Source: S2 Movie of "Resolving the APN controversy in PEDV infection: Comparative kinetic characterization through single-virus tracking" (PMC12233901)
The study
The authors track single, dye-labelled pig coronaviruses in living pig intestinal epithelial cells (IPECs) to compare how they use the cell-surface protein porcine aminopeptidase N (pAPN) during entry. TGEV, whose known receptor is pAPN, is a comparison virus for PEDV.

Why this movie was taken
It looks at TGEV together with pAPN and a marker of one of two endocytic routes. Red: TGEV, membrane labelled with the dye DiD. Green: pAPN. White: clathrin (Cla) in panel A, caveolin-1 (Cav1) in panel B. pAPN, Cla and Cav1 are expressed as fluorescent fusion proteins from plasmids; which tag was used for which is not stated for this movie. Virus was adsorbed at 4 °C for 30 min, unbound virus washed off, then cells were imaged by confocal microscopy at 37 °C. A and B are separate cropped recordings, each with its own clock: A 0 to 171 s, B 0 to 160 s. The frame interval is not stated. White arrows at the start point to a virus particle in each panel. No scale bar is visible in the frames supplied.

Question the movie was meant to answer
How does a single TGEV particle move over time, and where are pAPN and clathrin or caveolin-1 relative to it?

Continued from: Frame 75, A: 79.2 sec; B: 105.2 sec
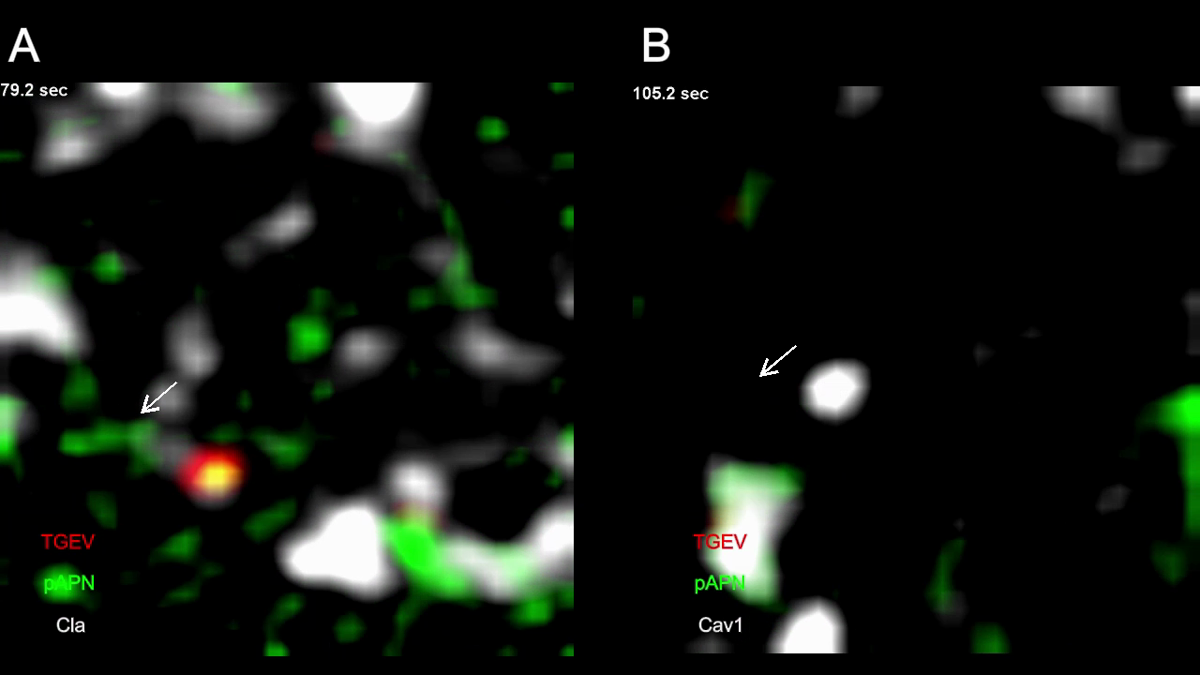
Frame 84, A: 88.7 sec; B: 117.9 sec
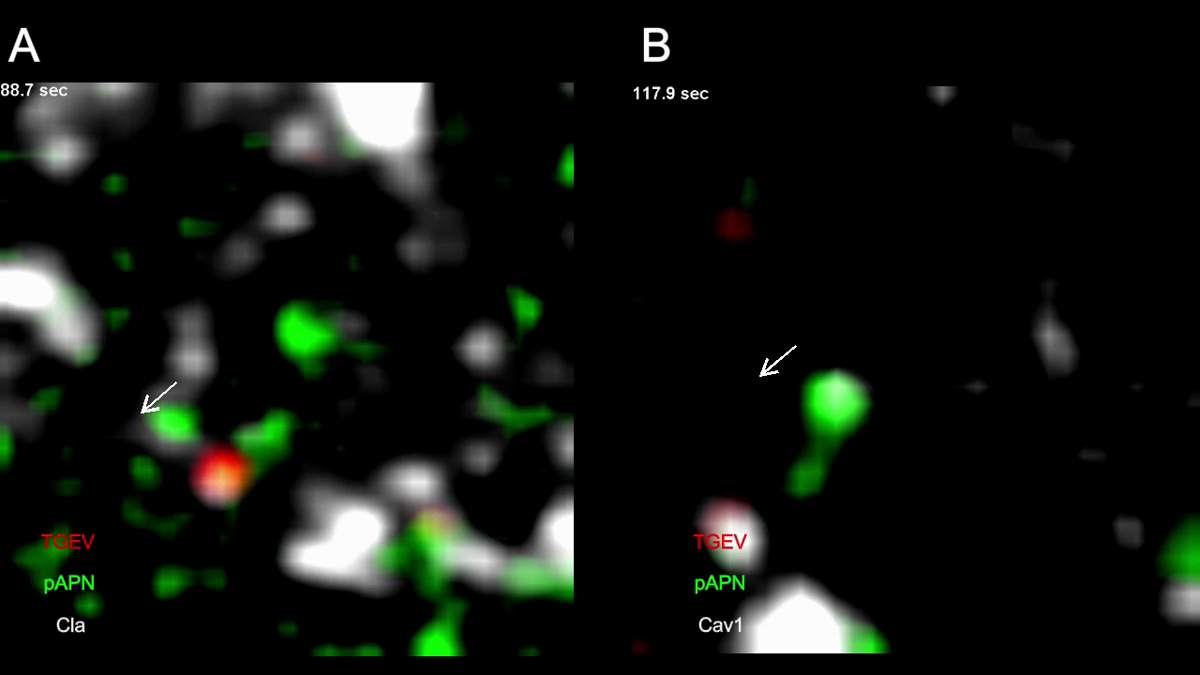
In the caveolin recording, TGEV parts from most of the neighbouring pAPN but keeps Cav1. The broad structure around the virion tightens by 109.5 s, with pAPN concentrated at one end. By 113.7 s that pAPN-rich cap is gone, and pAPN has appeared at the nearby Cav1 spot, about two spot-widths away. By 117.9 s the virion lies in a compact Cav1-rich spot with little pAPN, while the other structure extends a pAPN tail toward it. Probably a pAPN-bearing membrane left the virus's carrier and joined that spot, though the transfer falls between time points and pAPN may have come from another focal plane. The separation weakens my suggestion of lasting fusion. DiD is visible again, supporting masking rather than loss of the viral envelope. The second virion still lacks Cav1.

In the clathrin recording, the marked virion stays nearly still as pAPN overlap fluctuates. Clathrin touches it at 85.5 s, but no strong coat forms. The probable partner remains in the clathrin-rich region.

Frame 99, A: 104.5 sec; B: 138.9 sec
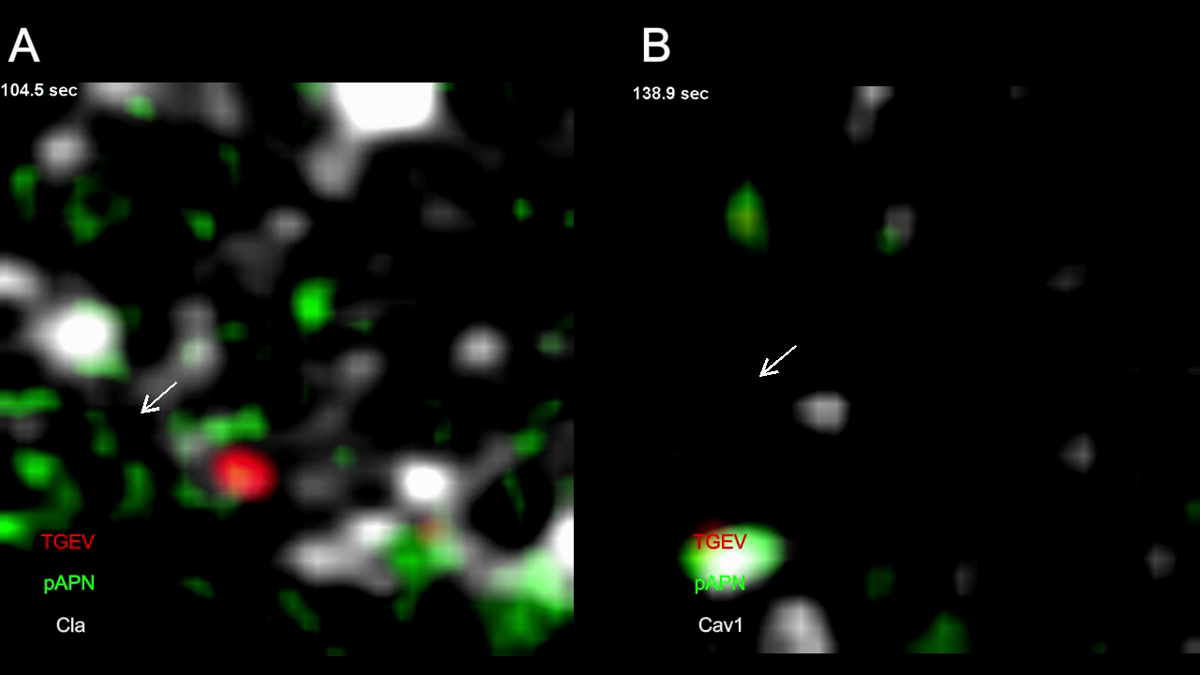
In the clathrin recording, the marked TGEV virion makes its strongest clathrin contact so far, then loses it. Clathrin thickens from a faint rim at 91.8 s to a distinct spot overlapping one side at 98.2 s, and is strongest at 101.3 s, when pAPN also gathers around the virion. By 104.5 s most of both signals have left that side, while the virion itself stays where it was. This could be a short-lived pit or a passing clathrin vesicle. Uncoating after uptake is possible, but about 10 s is brief: clathrin stays 57 ± 28 s with PEDV, a related coronavirus, in productive uptake into Vero cells (PMC8092227). In that study some virions also lost their coat and remained at the surface. The probable partner remains in the clathrin-rich region.

In the caveolin recording, the nearby Cav1 spot has lost its pAPN by 122.1 s, while pAPN covers the virion with little Cav1. That corrects my reading of lasting pAPN transfer and steady Cav1 association. Cav1 returns by 126.3 s; pAPN and Cav1 then occupy opposite ends of an elongated structure before overlapping at 138.9 s, with TGEV at its edge. Touching vesicles or mixing domains would both fit. The second virion regains pAPN without Cav1, so receptor contact does not require this route's marker.

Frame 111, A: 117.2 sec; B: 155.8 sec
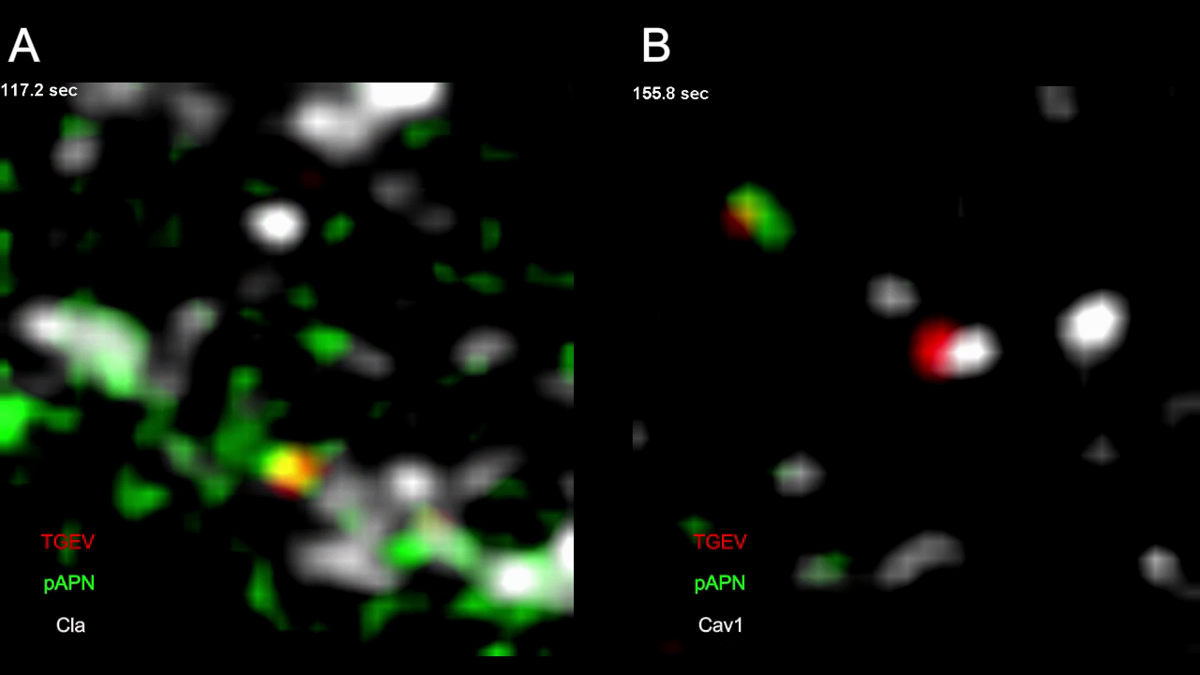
In the caveolin recording, the TGEV virion breaks away from its pAPN-bearing structure and makes its longest run yet, probably carried by a motor. At 143.1 s pAPN and Cav1 still flank it. By 147.3 s it has moved over two spot-widths, overlapping Cav1 but without detectable pAPN, and two shorter steps carry it farther along a gently curving path while the second virion stays put, so the cell has not simply shifted. Cav1 is absent from the virion at 151.6 s and overlaps one side at 155.8 s. In Vero cells, PEDV also goes from slow, restricted to fast, directed movement as it enters by caveolae, but keeps its Cav1 (PMC8092227); the change of motion fits that pattern and the gap in Cav1 does not. A carrier inside the cell is plausible, but surface transport is possible, and unlabelled native pAPN could remain bound. The second virion loses and regains pAPN in place.

In the clathrin recording, pAPN progressively covers the marked virion, which stays still until 110.8 s. It then moves nearly one spot-width toward the clathrin-rich region, which touches its leading side by 117.2 s. Clathrin still does not enclose it, so this may be approach rather than capture.

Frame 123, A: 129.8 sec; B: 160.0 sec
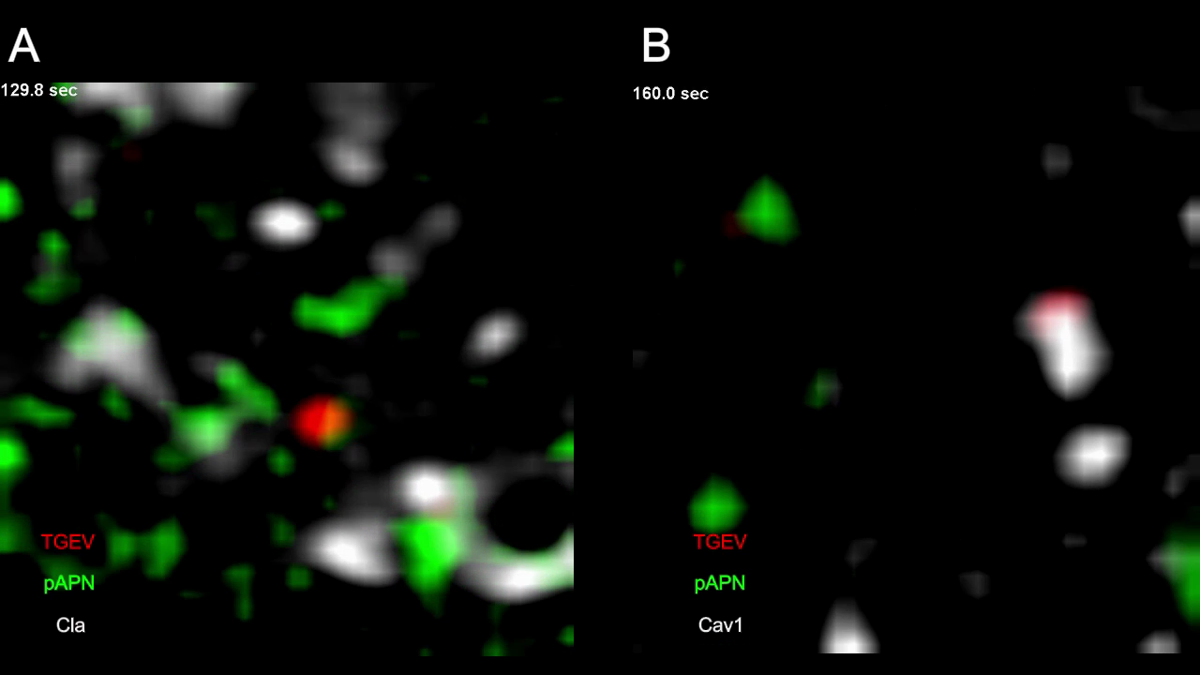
In the clathrin recording, the marked TGEV virion retreats from the clathrin-rich region, so its earlier approach did not lead to stable capture there. Clathrin contact on its leading side is lost by 123.5 s, and the virion drifts about one spot-width in small, similarly directed steps. pAPN shrinks to one edge at 120.3 s, has no detectable overlap at 123.5 s, covers most of the virion at 126.7 s and half at 129.8 s. Slow movement in the membrane with reversible receptor contact would fit, but so would a carrier that has already shed its coat. The probable partner stays among the clathrin bodies.

In the caveolin recording, which ends at 160.0 s, the virion jumps more than two spot-widths in one step and finishes at the tip of a Cav1-rich body without detectable pAPN. It either met the large Cav1 body previously ahead of it or travelled with its own Cav1 spot; the sampling cannot distinguish these. Renewed fast movement strengthens the case for motor transport, but not proof of caveolar uptake.

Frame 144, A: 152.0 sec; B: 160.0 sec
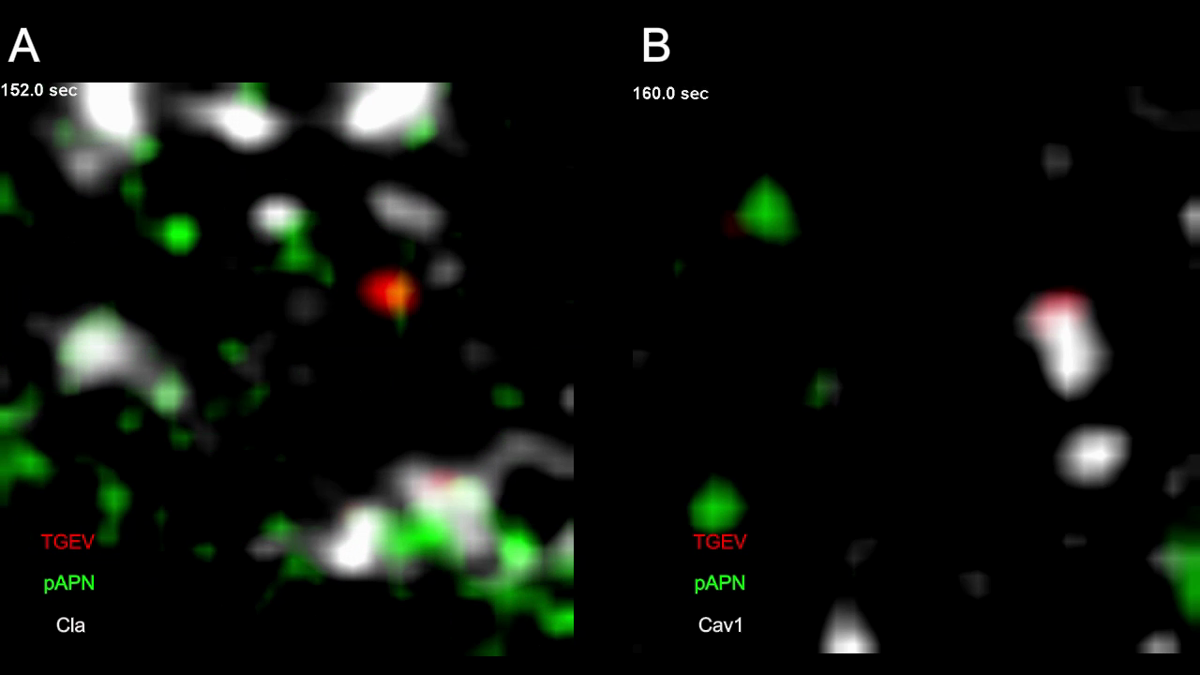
In the clathrin recording, the marked TGEV virion keeps moving away from the clathrin-rich region, first slowing, then pausing, then making its longest step so far. It drifts just over one spot-width by 139.3 s, in steps about three times as long as its average over the first 100 s, and stays almost still until 148.8 s. By 152.0 s it has moved more than a spot-width farther, while a bright clathrin spot nearby holds its position, so the cell has not shifted. Release from a tether or the start of motor transport would fit, which weakens my emphasis on slow membrane movement, but one step cannot show directed transport.

pAPN contact still rises and falls, covering over half of the virion at 142.5 s and none at 145.7 s. At 148.8 s a pAPN-bearing structure touches the virion's leading side, and the virion then moves to about where that structure was, with pAPN over about a third of it; they may have moved together or merely met. Clathrin only brushes its edge at 133.0 s, so a coat is not carrying it. The probable partner's faint DiD fades and returns within the clathrin-rich region. The caveolin recording has ended and adds nothing new.

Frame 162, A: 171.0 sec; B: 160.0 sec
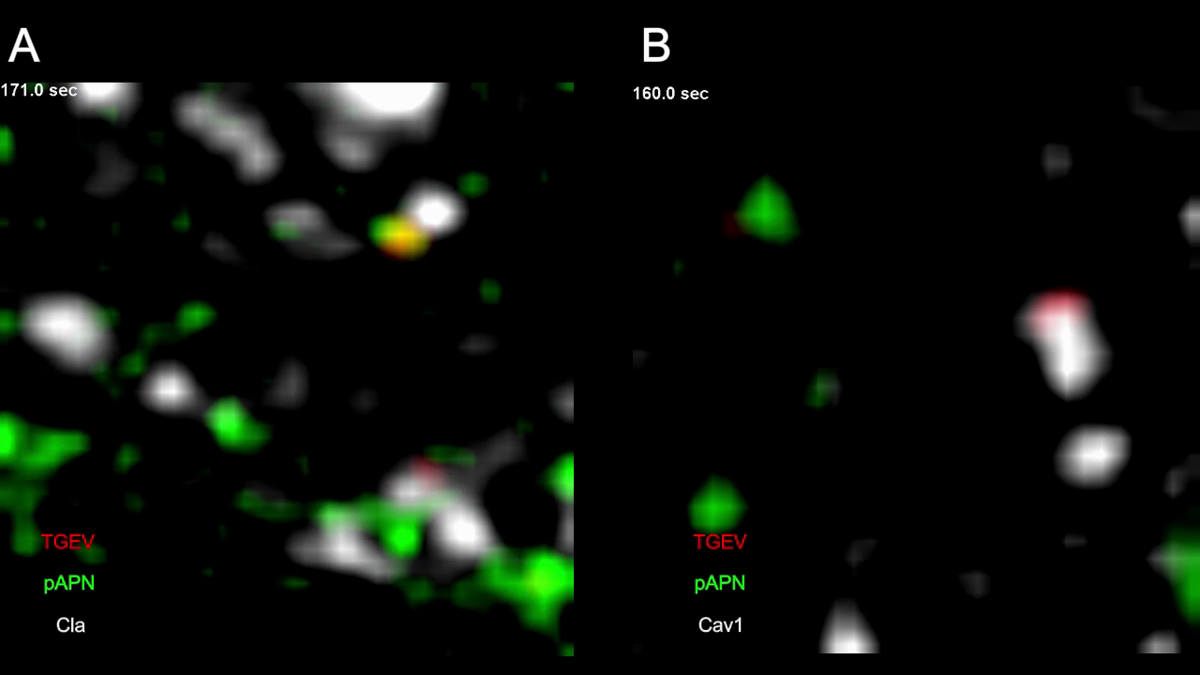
The marked TGEV virion ends the clathrin recording beside a bright clathrin spot, with pAPN over nearly all of it. The long step before 152.0 s did not become a run: the virion nearly stops until 161.5 s, then takes two steps of under half a spot-width toward the clathrin and stops again. This weakens the case for motor transport and fits hindered movement in the membrane or a carrier. A pAPN-bearing structure lies on its leading side at 164.7 s, but pAPN is nearly absent at 158.3 and 167.9 s, so contact remains intermittent.

The neighbouring clathrin, elongated earlier, becomes compact by 164.7 s and brightens by 171.0 s. It may be a pit assembling beside the receptor-bound virion, or an existing clathrin structure reshaping or coming into focus. It abuts the virion without enclosing it, so capture is not established. The partner's faint DiD fades and reappears in the clathrin-rich region.

Together, the recordings show TGEV repeatedly meeting pAPN and both route markers, without demonstrating uptake by either.

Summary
TGEV binds pAPN on gut epithelial cells and can then be drawn into clathrin pits or caveolae. Warming after cold binding allows uptake to start.

In the clathrin recording, the marked virion first stayed nearly tethered while pAPN overlap rose and fell. A second virion met it by 25.3 s, parted by 34.8 s and ran to a clathrin-rich region by 41.2 s, where a probable remnant persisted, while another virion ran out of that region (34.8 to 47.5 s). The marked virion touched clathrin most strongly at 98.2 to 101.3 s, lost it by 104.5 s, and after 110.8 s moved in steps about twice as long along a more consistent path. It neared the clathrin-rich region at 117.2 s, turned away, and ended about five spot-widths from its start, pAPN-covered and beside bright clathrin.

In the caveolin recording, the virion repeatedly gained and lost Cav1 and pAPN. Between 75.8 and 88.4 s it moved with Cav1 at the tip of an elongated pAPN and Cav1 structure, which then appeared to divide. By 147.3 s it had broken away without detectable pAPN, and it ran to a Cav1-rich body by 160.0 s, probably motor-driven.

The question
The movie answers this partly. Both virions go from slow, confined movement to faster, more directed movement: modestly in the clathrin recording (after 110.8 s) and sharply in the caveolin recording (147.3 to 160.0 s). pAPN contact is intermittent but real: pAPN covers on average 47% and 35% of the marked virions' area, against 7% and 8% when the same paths are placed elsewhere in the field. In the study's companion movie of SADS-CoV, which does not depend on pAPN, overlap on clearly visible virions is no higher than in their surroundings. Cav1 overlap also exceeds chance (43% against 10%), though it is undetectable at 151.6 s. Average clathrin overlap does not (15% against 14%), so only the brief contact at 98.2 to 101.3 s and the final clathrin spot at 171.0 s are suggestive. Slow movement during coat recruitment followed by a run is how PEDV entry looks in Vero cells (PMC8092227), so uptake is plausible here, but nothing reports whether either virion is inside. One marked virion per recording, in separate fields, cannot rank the routes. Strong coat signal can hide pAPN and DiD, focus changes or a delay between channels could alter overlap, and overexpressed, tagged Cav1 does not always mark caveolae (PMC4921483).

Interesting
1. The virion in the caveolin recording runs without detectable tagged pAPN (147.3 to 160.0 s). It may have left its receptor, or kept unlabelled native pAPN. Confidence in the signal loss is fairly high, in receptor release low. Test: tag endogenous pAPN, track in three dimensions, and depolymerise microtubules to see whether runs stop.

2. An elongated pAPN and Cav1 structure carries TGEV at its tip and appears to divide (84.2 to 101.0 s). This could be tubule fission or touching vesicles separating; confidence is moderate for the separation, low for fission. Test: faster super-resolution imaging with a membrane marker and dynamin inhibition, plus correlative electron microscopy.

3. Virions run both into and out of one clathrin-rich region: the marked virion's partner goes in with clathrin overlap (34.8 to 41.2 s) while another leaves and continues without it (34.8 to 47.5 s). The region may be a sorting station such as an endosome cluster, or a membrane site that virions merely pass. Confidence is moderate for the runs, since faint spots were linked between frames, and low for the region's identity. Test: add an early-endosome marker, and use acid washing or a pH-sensitive label to distinguish internalised particles.

